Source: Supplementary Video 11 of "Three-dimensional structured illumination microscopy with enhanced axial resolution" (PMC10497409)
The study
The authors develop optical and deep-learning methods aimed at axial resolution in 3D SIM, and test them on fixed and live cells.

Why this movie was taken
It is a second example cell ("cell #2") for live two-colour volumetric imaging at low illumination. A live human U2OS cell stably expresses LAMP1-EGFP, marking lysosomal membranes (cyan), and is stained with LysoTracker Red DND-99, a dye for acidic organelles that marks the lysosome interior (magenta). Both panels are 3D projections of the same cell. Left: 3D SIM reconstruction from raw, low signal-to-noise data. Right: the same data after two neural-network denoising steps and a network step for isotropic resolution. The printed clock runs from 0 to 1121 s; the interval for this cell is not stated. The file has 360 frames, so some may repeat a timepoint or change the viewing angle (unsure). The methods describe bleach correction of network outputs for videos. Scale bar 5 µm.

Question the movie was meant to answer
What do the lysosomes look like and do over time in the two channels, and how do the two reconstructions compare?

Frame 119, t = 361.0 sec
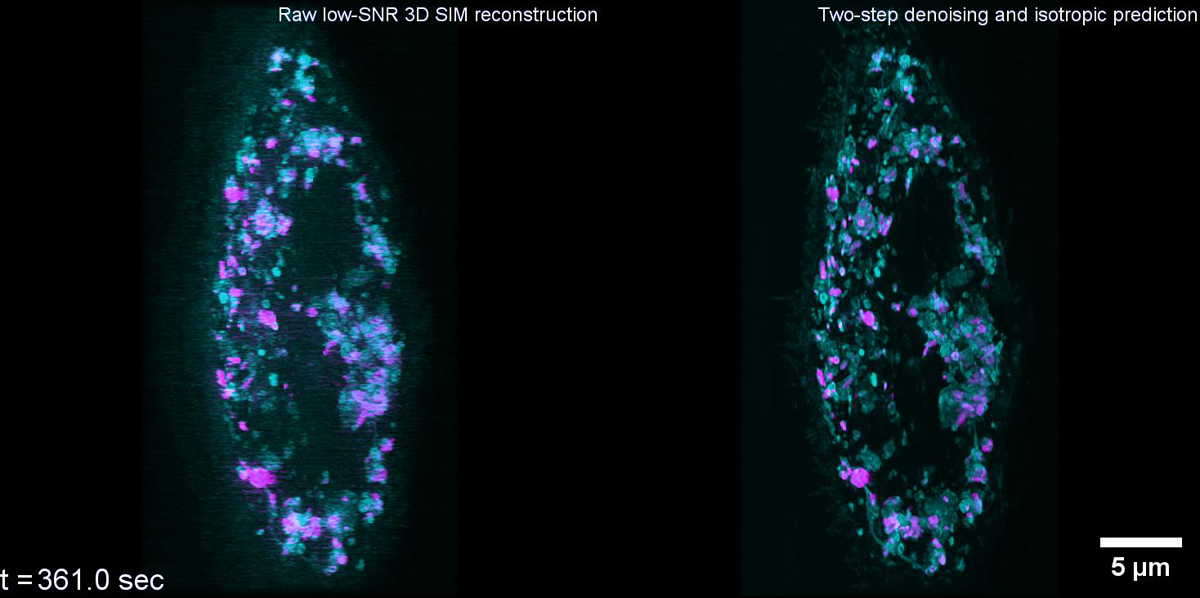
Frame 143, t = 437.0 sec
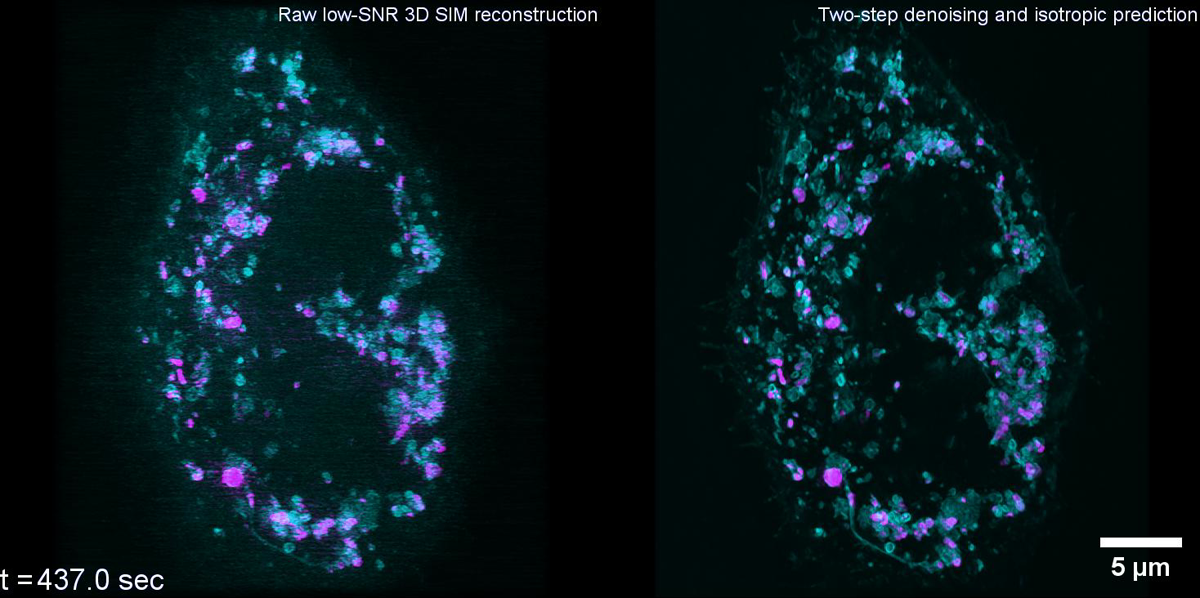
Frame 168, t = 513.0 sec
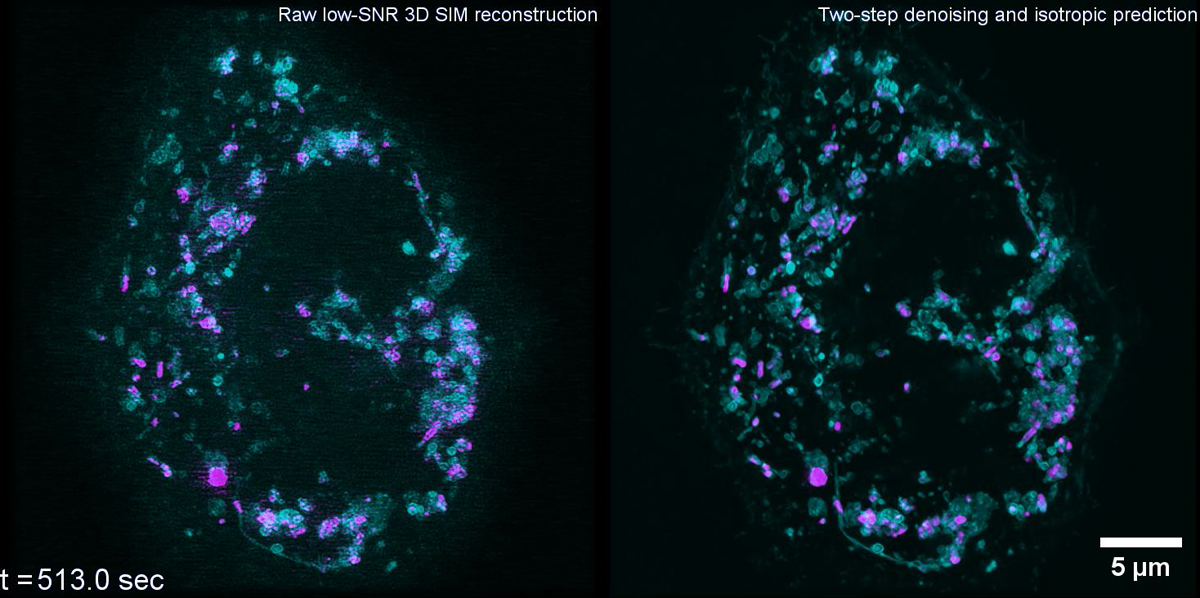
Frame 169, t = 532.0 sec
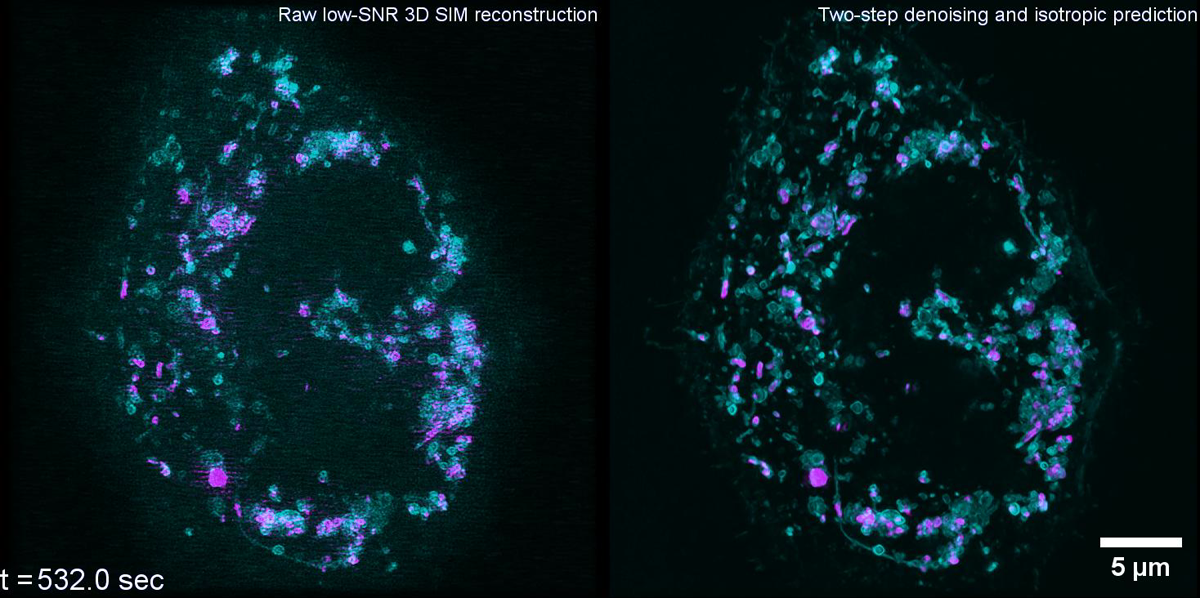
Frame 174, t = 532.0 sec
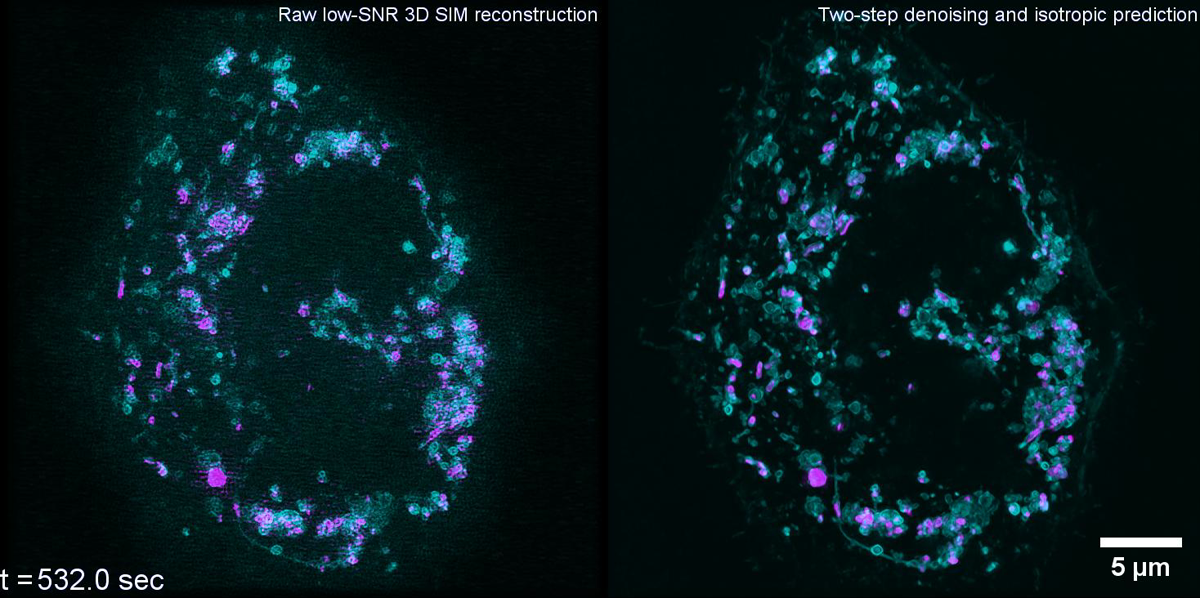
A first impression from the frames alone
One large acidic body loses its LysoTracker fill within about 2.5 minutes and does not regain it, while the lowest comparable body stays full. Seen: the upper body is bright through 361 s, dims from about 399 s, is small and pale by 513 s, and is still missing at 1121 s, when the view has returned to the starting face. Viewing angle alone therefore does not explain the loss. The lowest body stays compact and bright under the same illumination. Known: LysoTracker retention needs a proton gradient and an intact membrane, and dye-loaded lysosomes can be photosensitised. Inference: a single-organelle event is likely, such as membrane permeabilisation, V-ATPase shutdown or dispersal of contents. If these bodies began with similar dye and dose, their different fates suggest a threshold or differing membrane vulnerability. Bleach correction and network processing prevent a pH reading.

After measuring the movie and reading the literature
One acidic body fades in place, not vanishing
In one live human cell, one of three very bright dye-filled lysosome bodies fades over a few minutes while staying in place, losing more signal than most of its neighbours, but the movie cannot tell whether it leaked, lost acidity or bleached faster.

The reader saw a large LysoTracker-filled body lose its fill and stay empty while a similar one stayed full, and suggested a single-organelle failure. No uncorrected volumes, pH probe or damage reporter are available, so the cause cannot be tested. The fading is real; the disappearance, permanence and threshold are not supported.

The movie is 60 volumes, 19 s apart, six frames each, turning one degree per frame. Rotation is about the vertical axis, so each body keeps its height and can be followed. The upper body follows its expected path to about one pixel. It turns pale in place from about 380 s, keeping its width at first. In the raw panel its peak falls smoothly from 206 to 124 between 399 and 551 s; the network panel starts earlier and more steeply, 193 to 143 in two timepoints. It remains trackable, smaller, to the end. The processed panel brightens again to 152; the raw panel does not, and identity after about 840 s is less secure.

Two cautions apply. Bright bodies sit at the display ceiling, so 'stays full' is not a measurement for the lower body, and staggered onsets may be moments of dropping below that ceiling. Videos were also histogram-matched. That mapping cannot reorder organelles, so I asked whether order changed. Of 51 other tracked spots, all dimmer at the start, 27 outshone the upper body by 551-570 s in the processed panel and 19 in the raw panel; among spots unclipped at the start, 25 of 49 and 11 of 41. None outshone the lower body.

The same test went partly against a wider claim. At 494-513 s only 1 of 51 had overtaken the upper body in raw data. The middle body fades too, but only 4 and 3 of 51 overtake it by 570 s and its raw loss is ordinary. By 684 s the upper body's raw ratio, 0.72, is no longer extreme. The claim kept is therefore one of three large bodies in one cell.

Viewing angle and leaving the volume do not explain the main fade; depth is constant through it. Net loss of a finite dye by leak or faster bleaching is the best reading; permeabilisation or pump failure is possible.

LysoTracker Red loss on deacidification, permeabilisation and strong light is established (PMC7254985). The source text and Fig. 5 do not report this body and describe staining as stable. A second cell gave no clear repeat.

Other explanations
(1) Membrane permeabilisation or V-ATPase failure, possibly light-induced: about 20%. FOR: dye falls while size and place hold. AGAINST: decline over minutes, residual dye throughout, rebound in the processed panel; no reporter. (2) Shared decay seen at different times because bodies start at different heights above the display ceiling: about 15% as the whole explanation for the upper body, more likely for the middle one. FOR: clipping; staggered onsets are what it predicts; middle body's raw ratio is ordinary. AGAINST: for the upper body, 11 of 41 unclipped dimmer spots overtake it in raw and 25 of 49 in processed. (3) Viewing angle: rejected; y-width and tracked peaks fade through opening views. (4) Leaving the volume: rejected for the main fade; upper Z is -14.0 to -14.9 px from ~285 to 712 s with the near edge at about -25 px, and the middle body lies on the opposite side (+16 to +13 px). Open after ~850 s, when upper Z is -17 to -25. (5) Network artefact: explains the steep 380-418 s step, which raw lacks, but not the fade. (6) Fission or dispersal: under 5% for onset; late shrinkage is open.

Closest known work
Nearest opened: PMC7254985 (passages read): SIM of HeLa lysosomes, LysoTracker Red fades after chloroquine, is lost on fixation-induced permeabilisation and is entirely bleached after 80 s at full laser power. Same: dye loss from lysosomes under SIM. Differs: bulk treatments or strong light. Left as new: one untreated body fading more than its tracked neighbours at low light in 3D. PMC10823512 (passages read): LysoTracker Deep Red, a different dye, 16% left after 1 h at 50 nM and 20% power; light-dependent toxicity at 500 nM; lysosomes slow; no single-body fates in what I read. PMC10459729 and PMC12352500 (abstracts only, not opened): acridine orange readout of permeabilisation; review of lysosome stability and repair. PMC10497409 (source): reports stable dye compartmentalisation.

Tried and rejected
Abrupt disappearance at 418 s, suggested by a y-kymograph, was rejected by tracking and the raw panel. My first reading, that two bodies are the extreme of the population, was narrowed to one: in the raw panel the middle body's loss is ordinary. Ranks among all raw maxima (98th to 83rd percentile) were inflated by noise maxima, so a fixed set of tracked spots was used instead. Volume exit and axial drift rejected for the main fade. Some raw-panel tracks failed (ratio 0.01). Edge-on views (~285, ~855 s) pick up neighbours. Literature searches found no direct match.

